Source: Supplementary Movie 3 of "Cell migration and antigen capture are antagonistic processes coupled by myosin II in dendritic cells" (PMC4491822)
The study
The authors film immature mouse bone-marrow-derived dendritic cells migrating in narrow fibronectin-coated microchannels (about 5 × 5 µm in section), and test what myosin IIA and the MHC class II-associated invariant chain (Ii) do in locomotion and in uptake of extracellular material.

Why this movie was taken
It is part of the basic description of vesicles containing extracellular fluid, in a cell with no drug treatment or gene knockout. The cell carries MHC II-GFP (I-Ab-GFP knock-in, green). The channel is filled with 10 kDa AF647-dextran, a fluid marker shown in red. Top strip: raw signal, middle plane. Bottom strip: 3D isosurface reconstruction of the same cell, from stacks of 10 planes 0.5 µm apart; one vesicle is coloured blue there so that it can be followed by eye. Spinning disk, 60× objective, one image every 30 s; printed clock 00:00 to 11:30 min. Scale bar 10 µm.

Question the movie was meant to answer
What happens over time to individual dextran-containing vesicles as the cell migrates, and where in the cell does it happen?

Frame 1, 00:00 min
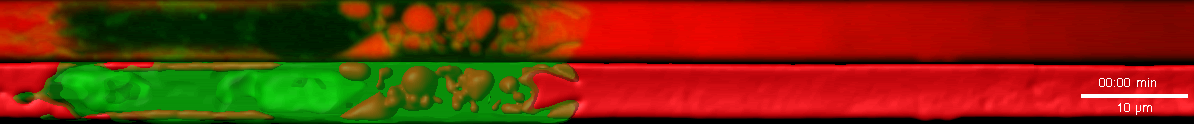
An immature dendritic cell samples its surroundings by macropinocytosis: actin-driven membrane ruffles close around extracellular fluid and pinch off large vesicles, whose contents can be concentrated, delivered to endolysosomes for processing and loading onto MHC II, or returned outside. Here the cell is squeezed into a channel that mimics tissue confinement, so uptake and locomotion must share one actomyosin machinery. In other work on these cells, myosin IIA drives fast movement, and Ii can redirect it toward the front, where it favours uptake. The dextran marks captured fluid, and MHC II-GFP marks the cell's membranes and endosomal compartments. The movie asks where such vesicles go and how long they last.

At this moment the cell is already loaded with fluid. It stretches over roughly 50 µm, and its dextran vesicles, the largest about 3 µm across and so in the macropinosome range, crowd into one end. The rest of the cell body, which probably holds the nucleus, largely excludes dextran. At the vesicle-rich end, cell edges flank a fluid-filled notch, possibly a ruffle or cup taking in medium. This end is probably the leading edge, but a single frame cannot show direction of movement, or whether individual vesicles are forming, fusing or emptying.

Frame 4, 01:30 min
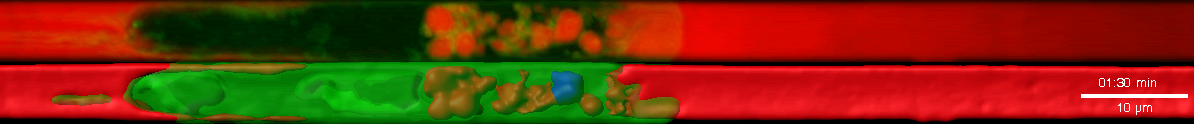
The cell is advancing toward its vesicle-rich end, which confirms that end as the front: in 90 s the leading edge gains about 8 to 9 µm and the rear about 7 µm, so protrusion slightly outpaces retraction.

The notch seen at the start was indeed an uptake cup. Its edges folded around medium by 00:30, and by 01:00 a rounded vesicle nearly 3 µm across, now marked blue, lay just behind the edge. Closure within a minute and such a size fit macropinocytosis, probably actin-driven.

At the back of the vesicle zone the cell is already clearing fluid. A dextran-filled wedge about 4 µm long and an oval compartment, each squeezed between the dark body and a wall, are gone from the raw signal and the reconstruction by 00:30. A faint, almost dextran-free patch of MHC II-GFP stays where the oval lay. The vesicles just ahead gain much less dextran area than is lost, so emptying outside is likelier than fusion, though one 30 s step cannot prove it.

The new vesicle stays almost fixed relative to the channel while the edge moves on about 3 µm. Older vesicles advance less than the dextran-poor body, so they shift rearward within the cell and pack together, still looking separate in the raw signal. They may be held by cytoskeleton anchored to the walls.

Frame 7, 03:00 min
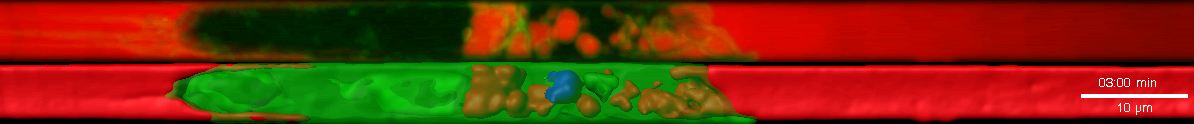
The cell keeps crawling and drinking at its front, while fluid already captured falls back through it. The rear advances about 5 µm. The leading tip gains about 7 µm but slows in the last 30 s, as folded membrane sheets sweep obliquely across the front and the broad dextran-filled lobe there breaks into smaller pockets. This looks like ruffles partitioning medium, probably by actin-driven folding, though I cannot tell which pockets are sealed.

The marked vesicle hardly moves relative to the channel, so it now lies about 18 µm behind the tip instead of 11. It remains round and bright in the raw signal two minutes after closing, with no sign of emptying; its irregular reconstructed outline may only reflect contact with a neighbour.

Behind it, previously distinct vesicles press against the advancing dextran-poor body and merge into one mass, making fusion more plausible, though tight packing could look similar. At the rear, a small MHC II-GFP spot lags behind the withdrawing body but is still drawn forward about 3 µm, so it probably sits on a trailing membrane strand that remains connected to the cell.

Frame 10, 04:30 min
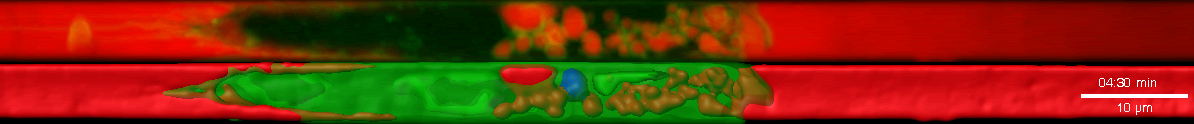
The cell's front has nearly stalled while its rear half keeps moving up, so the main cell body shortens: the tip dips back, recovers and nets only about 1.5 to 2 µm, whereas the dark body and its rear advance 4 to 5 µm. The whole cell does not shorten, because thin MHC II-GFP-bearing membrane behind the body stays almost where it was and is beginning to stretch into a tail. The leading edge is probably investing in folding: oblique sheets give way to clustered, membrane-rimmed pockets of 1 to 2 µm, and a new curved sheet encloses medium at the tip.

The marked vesicle creeps forward less than 1 µm, staying 18 to 19 µm behind the tip. Its rearward drift within the cell thus pauses with protrusion, while the body still closes in. It remains bright.

The rear mass resolves into one large vesicle, about 4 to 5 µm long and lying against a wall, plus smaller separate ones. The earlier mass was therefore at least partly packing, though selective fusion or fission could contribute. The reconstruction shows no MHC II-GFP over part of the large vesicle, so it may touch or be opening to the cell surface, but it has not emptied.

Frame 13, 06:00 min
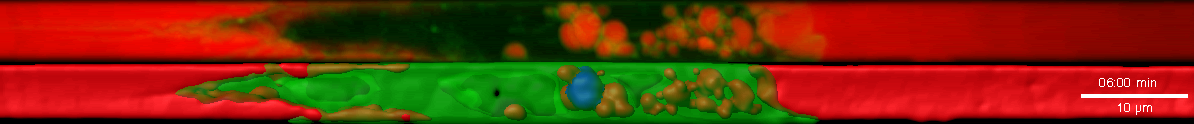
The cell clears its rearmost large fluid compartment, most likely by emptying it. The large wall-hugging vesicle flattens and dims by 05:00 and is gone by 05:30 from both raw signal and reconstruction, and a small MHC II-GFP spot with little dextran appears in the area it leaves. Between 04:30 and 06:00 the dextran-filled area of this zone in the middle plane falls by about 40%, well beyond what nearby vesicles gain, so release outside is likelier than wholesale fusion, although fluid outside this plane is not counted.

Neighbours meanwhile crowd onto the marked vesicle, first as a tapered dextran-filled structure pointing into it. Its reconstruction widens from about 2.5 to 3.5 µm, but MHC II-GFP rims still run across this bright cluster. It is therefore at least partly vesicles pressed together, and fusion is possible rather than shown.

The front resumes protrusion after 05:00, gaining about 5 µm, first as a sheet along one wall, then around a dextran-filled lobe that may be a new cup. The marked vesicle advances only 1 to 1.5 µm, so it now lies about 22 µm behind the tip. The dextran-poor body advances past one small, nearly stationary vesicle, which stays filled, so clearance is selective.

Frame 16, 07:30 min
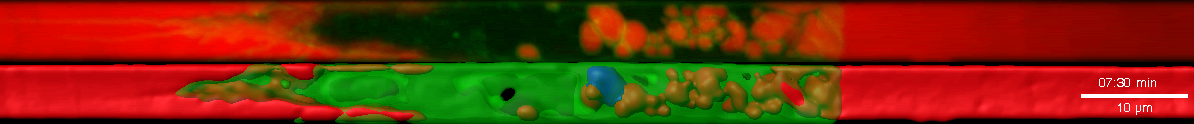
The front is making another uptake cup, and here the protrusion itself appears to trap the fluid. By 06:30 the sheet along one wall has raised a flap across the channel. By 07:00 the flap spans it, cutting off a pocket of medium from the fluid ahead, and by 07:30 membrane has narrowed the pocket's exposed opening to a slot about 2 to 3 µm long. Actin-driven folding probably closes it, and sealing is not yet shown. Uptake is thus roughly a minute-scale process, as with the first cup.

The tip gains about 2 µm and the dark body's rear about 3 µm. The far end of the trailing membrane does not follow, so the body pulls away from a tail that stays attached behind it and lengthens.

The marked vesicle now advances about 2 µm, holding its place some 22 µm behind the tip, so rearward drift has paused. It stays bright but elongates obliquely toward one wall, and bright MHC II-GFP rims still separate it from a lobe behind and a round vesicle ahead: these neighbours are packed against it but have not fused. The small vesicle beside the dark body, nearly stationary earlier, now creeps forward about 1 µm, still filled.

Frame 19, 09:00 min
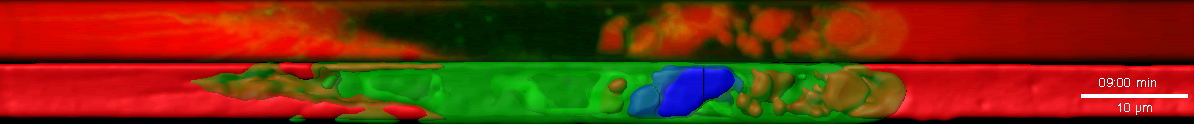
The captured fluid is coalescing near the dark body. By 08:00 the MHC II-GFP rim between the marked vesicle and the round vesicle ahead is gone, and one round compartment about 5 µm across takes their place, which is strong evidence of fusion. Small vesicles ahead then gather into a larger one by 08:30, and by 09:00 its dextran seems continuous with the marked compartment. The oblique object marked blue is then about 10 µm long, but a separate MHC II-GFP rim still sets off a vesicle of about 3 µm at its rear, so part of it is packing. The zone's total dextran area changes little from 07:30 to 09:00, as expected if existing vesicles merge. The forward shift is therefore mostly merging, not transport.

From 08:00 the reconstruction shows no MHC II-GFP over part of the marked vesicle, as in the large one before it vanished. It probably abuts the surface, perhaps before opening, but still holds dextran. The isolated vesicle beside the dark body disappears by 08:30; with no near neighbour to fuse with, release outside is likeliest.

The front gains about 6 µm. The earlier pocket's exposed slot closes, and a concave edge at 08:00 becomes a rounded lobe that is membrane-covered by 09:00, again a minute-scale uptake.

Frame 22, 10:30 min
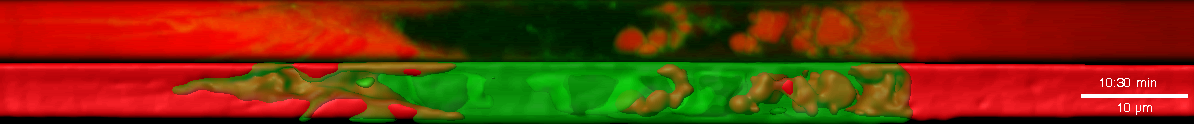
The cell loses its marked vesicle, most likely by emptying it outside. The marked object shrinks from about 10 µm long to roughly 6 by 09:30 and, much dimmer, 4.5 by 10:00. At 10:30 its dextran is gone, but an irregular patch of bright MHC II-GFP about 3 µm long stays in its place, probably the collapsed, folded membrane. That argues against a shift out of focus. The fluid stayed enclosed for about eight minutes after closing, then left within about 90 s. The bath also contains dextran, so opening alone would not dim the vesicle; its volume must be expelled.

Vesicles at its rear, one of them already separately rimmed at 09:00, stay filled, so they account for some of the shrinkage. The rest is not passed to neighbours: the zone's dextran area falls to about a third, while the next vesicles ahead do not swell. The narrowing gap in MHC II-GFP over the compartment cannot by itself show an opening or its closure.

The tip gains under 1 µm while the dark body's rear advances 3 to 4. Contraction during stalled protrusion may help squeeze fluid out, but the first compartments were lost while the tip moved fast, so a stall is not required. At the front, the newest large vesicle stays filled and drifts back about 1 µm relative to the channel.

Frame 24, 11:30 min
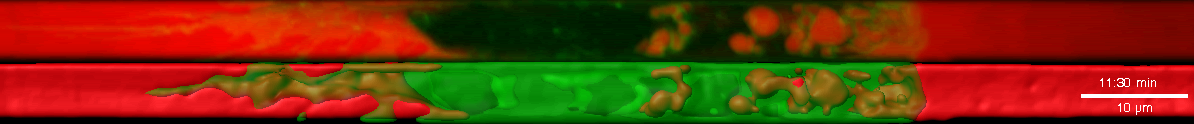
The cell slows down but keeps turning over fluid at the back of its vesicle zone. There, the rearmost round vesicle, about 2.5 µm wide, is no longer distinct by 11:00, leaving a dimmer, oblique compartment just ahead of it. The vesicle may have emptied or joined its neighbour; the dark body's front edge moves about 3 µm into the space. The marked vesicle does not reappear, and the MHC II-GFP patch it left shrinks to a small spot and then fades, which supports true loss rather than a brief shift out of view.

Nearer the front, the larger vesicles stay filled and slip back about 0.5 µm relative to the channel while the tip gains about 1.3 µm, mostly by 11:00, so they again drop back within the cell. Membrane folds still divide dextran at the tip, but no cup clearly closes. The dark body's rear advances about 2 µm, while the stretched tail stays attached behind it.

A small MHC II-GFP gap among the front vesicles disappears and returns without emptying, so such gaps alone do not mark opening. The broader pattern holds: capture at the front, retention for minutes, and loss beside the dark body, probably by release.

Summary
An immature dendritic cell crawls through a confining channel while cycling extracellular fluid. Its tip advances about 32 µm in 11.5 minutes, roughly half of it by 03:00, and the dextran-poor body, probably holding the nucleus, follows. At the front, membrane sheets, probably actin-driven, fold around medium and close in about a minute: a cup becomes the marked vesicle by 01:00, another narrows at 06:30-07:30, and another is covered by 09:00. Captured vesicles stay nearly fixed to the channel, or slip slightly back, when the front moves on, so they fall back toward the body. They pack together there, and some fuse, most convincingly at 08:00, when the rim between the marked vesicle and its neighbour vanishes and one 5 µm compartment remains. Compartments are lost at the back of this zone: two wall-side ones by 00:30, a large one by 05:30, a small isolated one by 08:30, and the marked one, after shrinking from 09:00, by 10:30. Uptake thus continues at the front while fluid is cleared farther back.

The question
The movie answers partly. Vesicle formation is clear: dextran is enclosed at the leading edge (00:00-01:00; 06:30-09:00). The relative rearward shift is also clear: the marked vesicle lies about 11 µm behind the tip at 01:30 and 22 µm at 06:00, mainly because the cell moves past it. It stays filled for about eight minutes, enlarges by fusion at 08:00, then collapses just ahead of the dark body (09:00-10:30). Release outside is the likeliest end: neighbours do not swell to match, no bright, concentrated remnant appears, and a dextran-poor patch of MHC II-GFP membrane stays behind. No opening to the surface is resolved at 30 s intervals, so division into small vesicles remains possible. Other work credits myosin II with moving macropinosomes toward the rear and promoting antigen delivery to endolysosomes (PMC8487646); with no endolysosomal marker here, partial delivery cannot be excluded.

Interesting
First, vesicles hold position relative to the channel while the dark body advances past or against them, and the large vesicle formed by 09:00 slips back about 1.6 µm between 08:30 and 11:30. They may be held by cytoskeleton anchored through adhesions, or carried by a weak rearward flow. The behaviour is clear, the cause a guess. Imaging F-actin and myosin II with the dextran, and comparing fibronectin with non-adhesive channels, would test it.

Second, the two largest losses (04:30-05:30 and 09:00-10:30) overlap slow phases of the tip while the body still advances, so contraction might help expel fluid. But the losses at 00:00-00:30 and 08:00-08:30 come while the tip moves 2 to 3 µm in 30 s, so a stall is not required. What every loss shares is its place, beside the advancing dark body, which may press on the vesicles. Confidence is low. Faster imaging with a myosin II reporter, scored over many cells and compared with myosin II inhibition, would test it; dextran pulsed and then washed out would show whether the fluid leaves.

Third, the cell stretches a tail. In the reconstruction the tail's end stays nearly fixed from about 04:00 while the dark body moves on, so the trailing membrane lengthens from about 6 to 25 µm. An MHC II-GFP spot in it creeps forward, so it is still connected to the cell; whether membrane is finally left behind is not shown, and the dextran among the strands may be ordinary medium. A membrane dye and imaging after the cell has passed would tell.

